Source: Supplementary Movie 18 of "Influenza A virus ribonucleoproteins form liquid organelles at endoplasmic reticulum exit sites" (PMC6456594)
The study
Influenza A has eight RNA segments, each packed with nucleoprotein (NP) and polymerase as a viral ribonucleoprotein (vRNP). vRNPs are copied in the nucleus, exported, and gather in cytosolic puncta called viral inclusions. The authors use live imaging, fixed-cell staining, electron microscopy and drugs to study these inclusions.

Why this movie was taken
Earlier work reported that vRNPs associate with the endoplasmic reticulum (ER) after leaving the nucleus, so the authors filmed both together. Human lung A549 cells were co-transfected with mCherry-NP (red, viral nucleoprotein) and ER-GFP (green, GFP carrying an ER signal sequence and a KDEL retention sequence) and infected with the PR8 strain at an MOI of 10 for 16 h. No drug is mentioned. Single panel, two-colour overlay, 32 frames; the printed clock runs from 0 to about 2 min 30 s, so about 4.8 s per frame if evenly spaced. Scale bar 2.5 µm.

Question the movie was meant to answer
How are the NP-labelled structures and the ER arranged and how do they move relative to each other over time, if at all?

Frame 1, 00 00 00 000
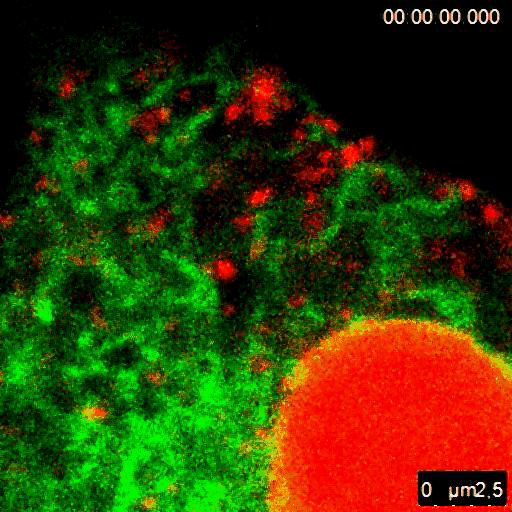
This A549 cell is 16 h into influenza infection and is still loaded with nucleoprotein in the nucleus while vRNP-type inclusions already populate its cytoplasm. NP coats viral RNA in the nucleus, where the segments are copied. Other work shows that exported vRNPs pass to the cytosol, associate with ER membranes and Rab11, and gather in inclusions where the eight segments are thought to meet before budding at the plasma membrane. mCherry-NP reports all tagged NP, so the intense nuclear pool probably mixes free protein with vRNPs.

ER-GFP fills the ER lumen, which is continuous with the nuclear envelope; the mixed signal rimming the nucleus fits that envelope blurred against nuclear NP rather than true mixing. The ER is dense beside the nucleus and thins outward into strands and patches around unlabelled gaps, probably other organelles.

The NP inclusions range from faint specks to compact bodies roughly half a micrometre across, with larger clusters near the cell edge. Many sit in ER-poor pockets or against ER strands, and only a few overlap them. One frame cannot tell attachment from crowding. The movie will test whether inclusions stay beside moving ER, slide along it, or travel independently, and whether they fuse or divide.

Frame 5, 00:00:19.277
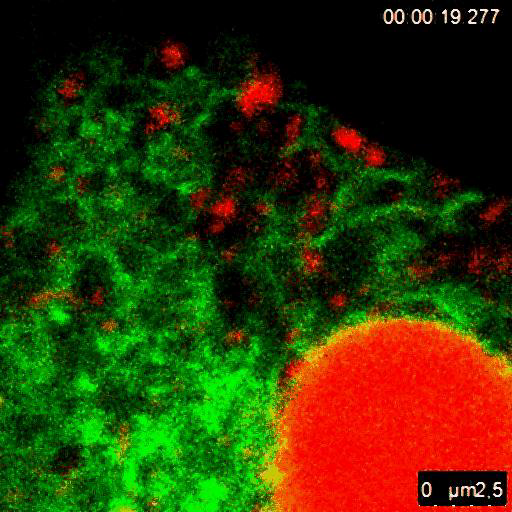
The inclusions are far more mobile than the ER framework around them. Most of the small ones change position or brightness within one 5 s frame gap, so few can be followed by identity; the bright body beside the ER sheet near the central gap is gone by the next frame, having moved away, broken up or left focus. The nucleus holds still, so this is not whole-cell drift.

The ER remodels too: the curved strand between nucleus and cell edge flexes and changes outline but stays recognisable while inclusions beside it change. That argues against fixed attachment to that strand, though brief contacts remain possible.

The large cluster at the cell edge persists but keeps changing shape, and ragged NP signal nearby resolves into two compact bodies. Deformable assemblies or regrouping vRNP-bearing vesicles could both do this; fusion is not resolved. Rab11 vesicle transport on microtubules probably contributes, but neither is labelled.

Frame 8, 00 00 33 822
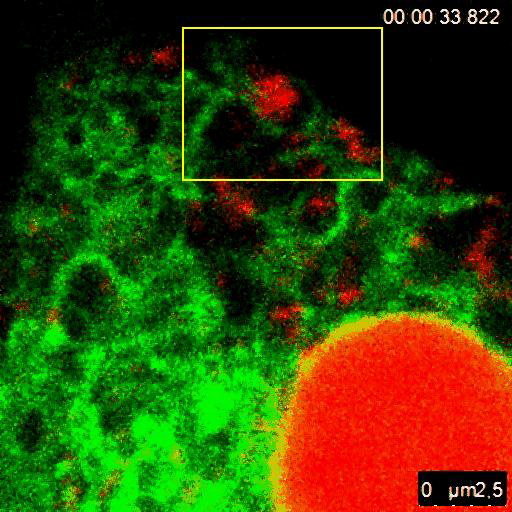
The ER is bending around inclusions and other cytoplasmic bodies, and NP keeps regrouping in the pockets it leaves. The strand between nucleus and cell edge steepens from a shallow curve into a hook, and an NP patch stays on its inner side throughout. That weakens my earlier argument against attachment: this patch may be tethered or simply confined, although its changing shape leaves its identity uncertain. Nearer the edge, another ER strand curves around an NP-poor space beside the large cluster. ER also arches around unlabelled bodies elsewhere, so wrapping is not specific to inclusions.

The large cluster stays near the edge but its outline loosens. The neighbouring pair draws into one compact body, then spreads into a ragged chain within about 5 s. Such reversibility suggests weakly held material or clustered vRNP-bearing vesicles rather than a rigid aggregate, though movement through the focal plane could contribute. Motor pulling and membrane tension probably shape the ER.

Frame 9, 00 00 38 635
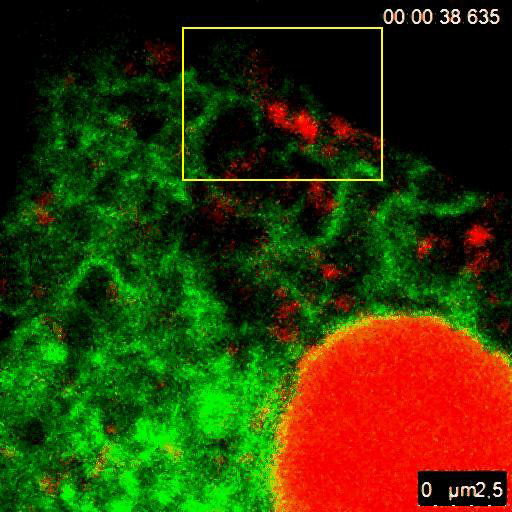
The large peripheral NP cluster appears to split and shift along the cell edge. One broad mass gives way to two compact, touching bodies, with faint NP left at its old site. The nearer body now almost meets the ragged chain, which has dimmed, so NP forms a broken row just beneath the cell margin. Fission of a deformable inclusion fits, but so does a vesicle cluster separating, or exchange with the chain or another focal plane. The displacement is roughly a micrometre in 5 s, compatible with motor-driven transport.

The ER strand curving around the neighbouring NP-poor space keeps its general course, so the ER is not carried along wholesale with this NP. Its weak signal beside the cluster leaves open whether membrane helps divide it.

The hooked strand also persists, and the NP inside lengthens against its inner face, supporting sustained proximity but not proving a tether. On the nucleus's other flank, an elongated NP patch condenses into a bright body with a dimmer neighbour, so regrouping is not confined to one site.

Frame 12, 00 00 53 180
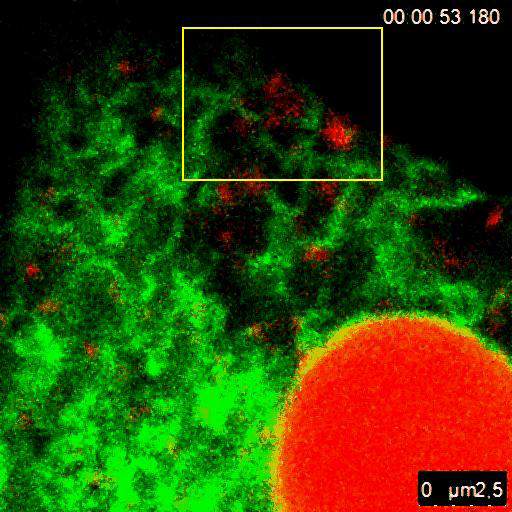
The NP beneath the cell edge keeps merging and loosening, so the split I described was not a lasting fission. The two touching bodies become one compact body within 5 s. That body then spreads into a ragged mass almost meeting the neighbouring chain: NP signal at the first site falls by about a third while that at the chain's site rises by nearly half, with the total roughly kept. By 53 s NP is compact at the chain's site but diffuse at the other. This favours material passing from one to the other, although movement through the focal plane could mimic it. Weakly held, vRNP-rich material or clustered vesicles both fit.

ER persists around this regrouping: a strand borders the NP at intermediate times, and ER signal fills the gap between the two masses at the end, perhaps partitioning them. In later work, Rab11a-marked inclusions fused and divided on ER contacts (PMC10695400); here the strand is beside the event, but its action is not seen.

The hooked strand holds its NP patch for about 10 s more, then straightens and frays as the patch dims and an NP body appears at its nuclear end. Contact therefore looks sustained but temporary. Toward the other flank, a cupped ER strand straightens and persists while bright NP bodies beneath it disperse, again showing faster NP turnover than ER remodelling.

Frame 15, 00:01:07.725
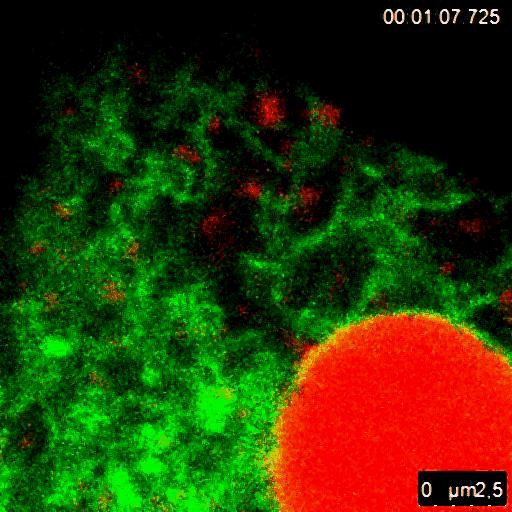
The ER cups NP again, so my earlier picture of the hooked strand straightening and its contact ending was too final. Within about 10 s, ER between nucleus and cell edge curves around an NP body and deepens into a hook as the NP inside elongates. By 67 s the strand has opened into a diagonal, but two NP bodies remain on its peripheral side. Repeated contact fits weak tethering or confinement in a membrane-bounded pocket; the NP may not be the same material each time.

In the neighbouring ER-poor pocket, compact NP spreads into a faint haze, then two bodies reappear. Loosely held vRNP-bearing vesicles, deformable material or focal movement could each explain this. Beneath the cell edge, two NP masses keep changing shape but stay separate, so exchange between them remains unproven.

In the dense ER, a few NP spots coincide with bright ER-GFP at 58 s, and at least one is still in place 5 s later while the ER around it has dimmed. Brief binding, slow passage through the mesh or overlap in depth could each do this.

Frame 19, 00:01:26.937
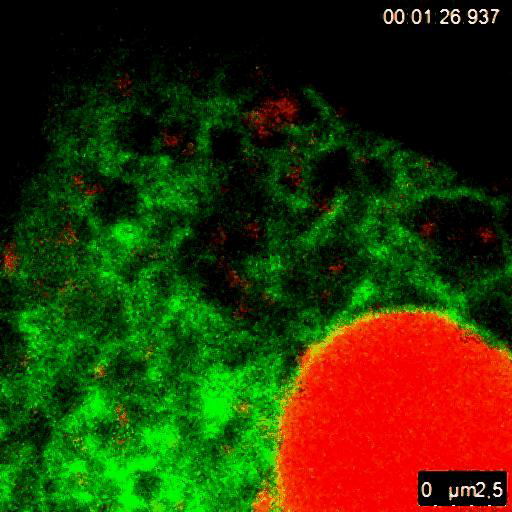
NP spots can linger inside the dense ER rather than merely passing through. Two spots there stay near their positions for roughly 10-15 s; one then dims, while the other stretches and appears to shift toward the cell edge. This fits slow passage or transient binding within ER mesh, though overlap in depth remains possible and frame-to-frame identity is not certain.

Beneath the cell edge, one NP mass spreads into a broad, ragged body as its neighbour shrinks from view. Absorption is possible, but so is departure, since the two are not seen joining. A short ER strand persists beside them throughout.

The ER also frames lasting pockets in which NP rearranges. In the pocket near the nucleus's far flank, scattered NP gathers into one cluster, then reappears as two separate bodies within about 10 s, while the arched ER rim endures. The ER probably guides or confines these inclusions without holding them rigidly.

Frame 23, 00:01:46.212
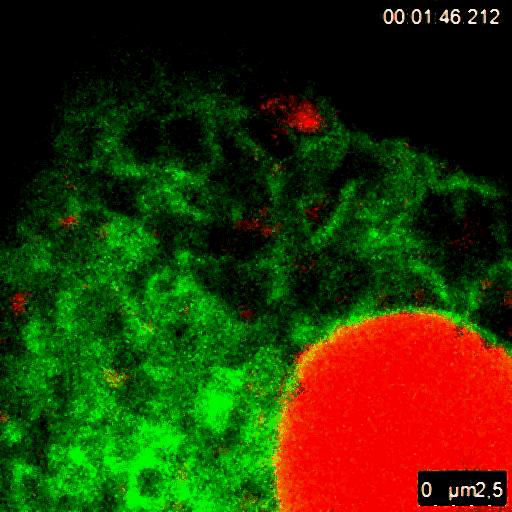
The cell-edge inclusion pulls itself together and then shifts along the margin, with the ER reshaping beside it. Its broad, ragged mass first narrows with fragments nearby, then becomes compact by 96 s; by 106 s a bright core lies about 1 µm further along the edge, trailing looser NP. The core now sits where the short ER strand stood, and ER curves around its inner side. The membrane may have been displaced or remodelled around it, perhaps by motors moving both.

In the dense ER, NP briefly forms streaks over a micrometre long, then compact bodies, then a patch mixed with ER signal. Streaks suggest travel along tracks or tubules within the mesh, though clustered vesicles or depth overlap could look similar.

The diagonal ER strand lasts throughout while NP beside it comes and goes. Two ER-framed pockets near the edge persist after detectable NP there disappears, and the far-flank pocket keeps its rim while its two NP bodies fade to haze. Bright inclusions are therefore not needed to hold these gaps open, and unlabelled organelles probably occupy some; but cytoplasmic mCherry-NP has by now faded to under a third of its starting level, so dim NP could remain unseen.

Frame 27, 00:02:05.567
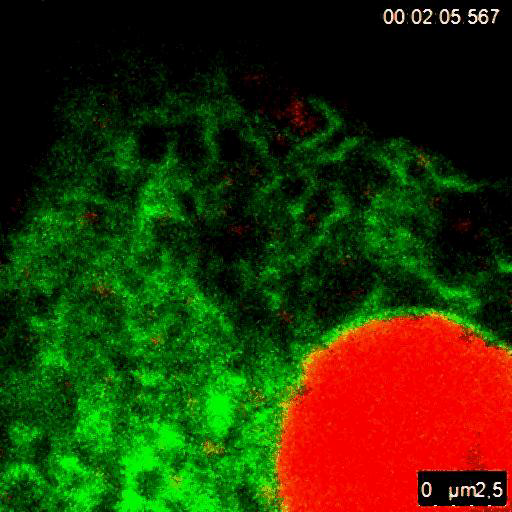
The cell-edge inclusion is reshaping around one place rather than travelling onward. Its compact core loosens into a broad mass by 111 s, draws back along the edge, then by 125 s returns close to where it began, dimmer and ragged. Cytoplasmic NP has faded across the cell while ER-GFP has hardly dimmed, which points to mCherry bleaching; this inclusion's loss of about a third of its signal in the last 5 s is steeper, so some NP has probably also dispersed or left the focal plane. An ER strand persists beside it and bends into a hook; for about 10 s this strand lies between the main mass and a small NP body, consistent with a membrane partition, though no pinching-off is seen.

Deeper in, the diagonal strand runs beside elongated NP at 120 s, then frays into shorter, branching elements, with faint NP left in the mesh. ER tubules are probably sliding and reconnecting.

In the dense ER, one NP spot stays within about 0.3 µm for 15 s, briefly beneath an ER arc, before nearly fading, while its neighbours turn over between frames. NP has lain within about 0.7 µm of this place in almost every frame since 58 s, so the site seems to recapture or hold NP even if the particles differ. That strengthens the case for local retention, but not for membrane binding specifically.

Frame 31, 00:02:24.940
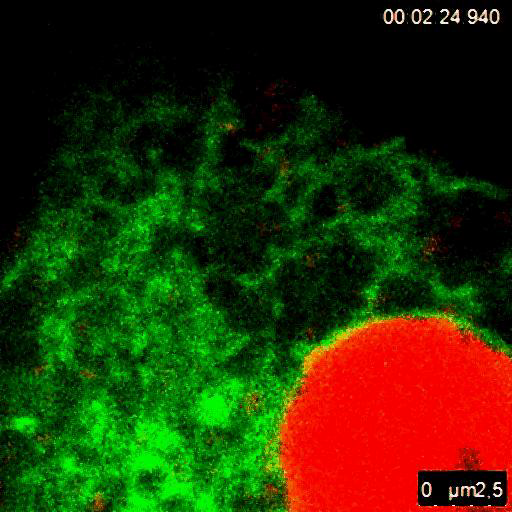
The peripheral inclusion is coming apart and partly regathering while the ER keeps a hold on the space beside it. Its NP breaks into small pieces by 2:10-2:15, some touching ER, condenses into a dim body near its old place at 2:20, then thins to haze. The hooked ER strand outlasts these changes for about 15 s, curving mostly around an NP-poor space, before it blurs into diffuse ER. Other ER strands nearby stay sharp at that moment, so the whole cell has not left focus; the hook has probably rearranged or tilted out of the plane, and bleaching of mCherry makes the remaining NP harder to see.

The far-flank pocket refills: NP bodies regroup there, and by the end NP lies against its ER wall, so the earlier haze was not a final loss.

In dense ER beside the nucleus, an NP patch stays near one site for almost 20 s. NP has been present in this small perinuclear area in every frame since about 82 s, changing shape and sometimes spreading, so this is the clearest sign yet of local retention or repeated recapture. Farther out, an ER arc forms over NP spots that become a streak within 5 s, then the arc fades. Overall, contacts are repeated and temporary, probably reflecting weak tethering, crowding, or both.

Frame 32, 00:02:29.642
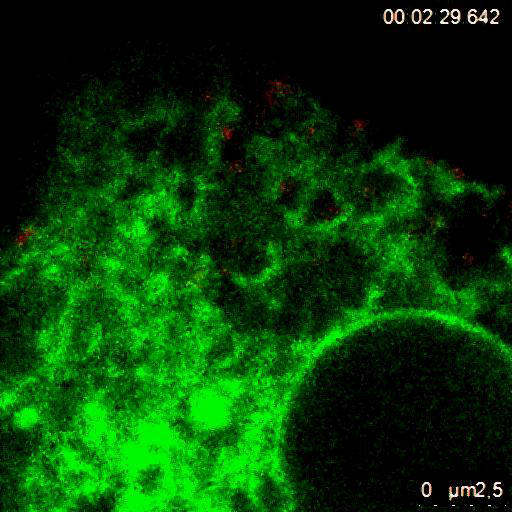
The nucleus has almost certainly not emptied its NP, even though its intense mCherry-NP signal vanishes within 5 s. Export or envelope rupture should flood the cytosol with NP, yet cytoplasmic NP is as bright as before, the nucleus keeps its outline, and ER-GFP traces an unbroken nuclear envelope. Because only the nucleus goes dark, a display or export fault is likelier than a change in the cell or in mCherry detection. The nuclear signal stayed at the display maximum while cytoplasmic NP faded, so it suggests abundant nuclear NP but cannot show its amount or any export during the movie. The clean rim supports reading the earlier mixed signal as envelope overlapping nuclear signal.

In the cytoplasm, the ER remains continuous with that envelope through short strands, and a cupped strand shows clearly farther out around an NP-poor space. The NP haze at the cell edge gathers into a clearer body about half a micrometre across, while compact NP spots lie along ER margins and inside small ER-framed pockets. The relationship therefore remains close but changeable, with little lasting overlap seen in these places, consistent with transient contact or confinement.

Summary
In this infected A549 cell, exported vRNPs gather in cytosolic NP inclusions that move and regroup within a dynamic ER network. At 0 s, inclusions range from specks to clusters about 1 µm across, mostly in ER-poor pockets or beside ER strands. Small inclusions turn over within about 5 s, whereas some ER strands and pocket rims stay recognisable for tens of seconds while bending. The main cell-edge cluster appears as two touching bodies at 38 s, merges, appears to pass NP to its neighbour at 48 s, and forms two separate masses at 67 s. One mass spreads around 87 s, shifts about 1 µm by 106 s, draws back, returns ragged near that place at 125 s, then fragments and partly regathers by the end. In dense ER, single patches hold still for 10-20 s, and two small sites carry NP in nearly every frame for over a minute. Weak vRNP-vesicle interactions, microtubule transport and membrane tension probably drive this; in the study's companion films inclusions move much less under nocodazole than under DMSO. Cytoplasmic NP signal falls to under a quarter while ER-GFP loses only about 15%, so bleaching of mCherry is the likely main cause. The nuclear signal's disappearance at 149 s is probably a display or export fault.

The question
The movie answers this partly. NP inclusions and ER lie close together but overlap little where inclusions are bright: in the first 50 s, ER signal at NP spots is about half the cell average. NP sits in ER-framed pockets, along strands, or within dense mesh (0, 38, 67 and 149 s). The two move semi-independently. NP regroups while neighbouring ER persists, yet ER strands repeatedly curve around inclusions (34 and 67 s) and shift beside the edge cluster (106-125 s). ER also arches around NP-free spaces (38, 125 and 149 s), so wrapping is not specific to NP. Repeated, transient proximity is well supported. Later work with labelled Rab11a describes inclusions contacting, sliding on, fusing and dividing at the ER (PMC10695400), and ER tubules mark where other RNP granules divide (PMC10088059). Tethering, ER-driven transport and ER-mediated division are compatible with this movie but not established by it, because one optical plane every 5 s cannot exclude overlap in depth or secure every inclusion's identity.

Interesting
The cell-edge inclusion repeatedly condenses, loosens and regathers, and at 48 s one site gains NP as the other loses it. This could mean liquid-like material or a loose vesicle cluster; in other work the inclusions are both, condensates packed with vesicles (PMC10695400). I am confident of the shape changes, not the cause. Faster volumetric imaging with labelled Rab11, photobleaching recovery and correlative electron microscopy could separate these.

ER pockets outlast their visible NP; the far-flank pocket empties to haze and refills. Unlabelled organelles may hold the gaps open and confine inclusions. I am moderately confident of the persistence and unsure what fills them, and dim NP may be missed late on. Mitochondrial, endosomal and lipid-droplet markers, plus uninfected controls, would test this.

Two places in the dense ER keep hosting NP, one from about 58 s and one beside the nucleus from about 82 s, while NP elsewhere turns over. They could be ER exit sites, near which inclusions form in other work (PMC10695400), or simply traps in the mesh. I am fairly confident of the recurrence and guessing at its cause. An exit-site marker filmed with NP would test it.

A bright ER-GFP mass beside the nucleus stays within about half a micrometre throughout while the surrounding mesh remodels. It could be stacked membrane, infection-altered ER or an effect of reporter overexpression. I am confident that it persists, but its nature is a guess. Electron microscopy, endogenous ER markers, photobleaching to test luminal continuity, and transfected but uninfected cells would help.

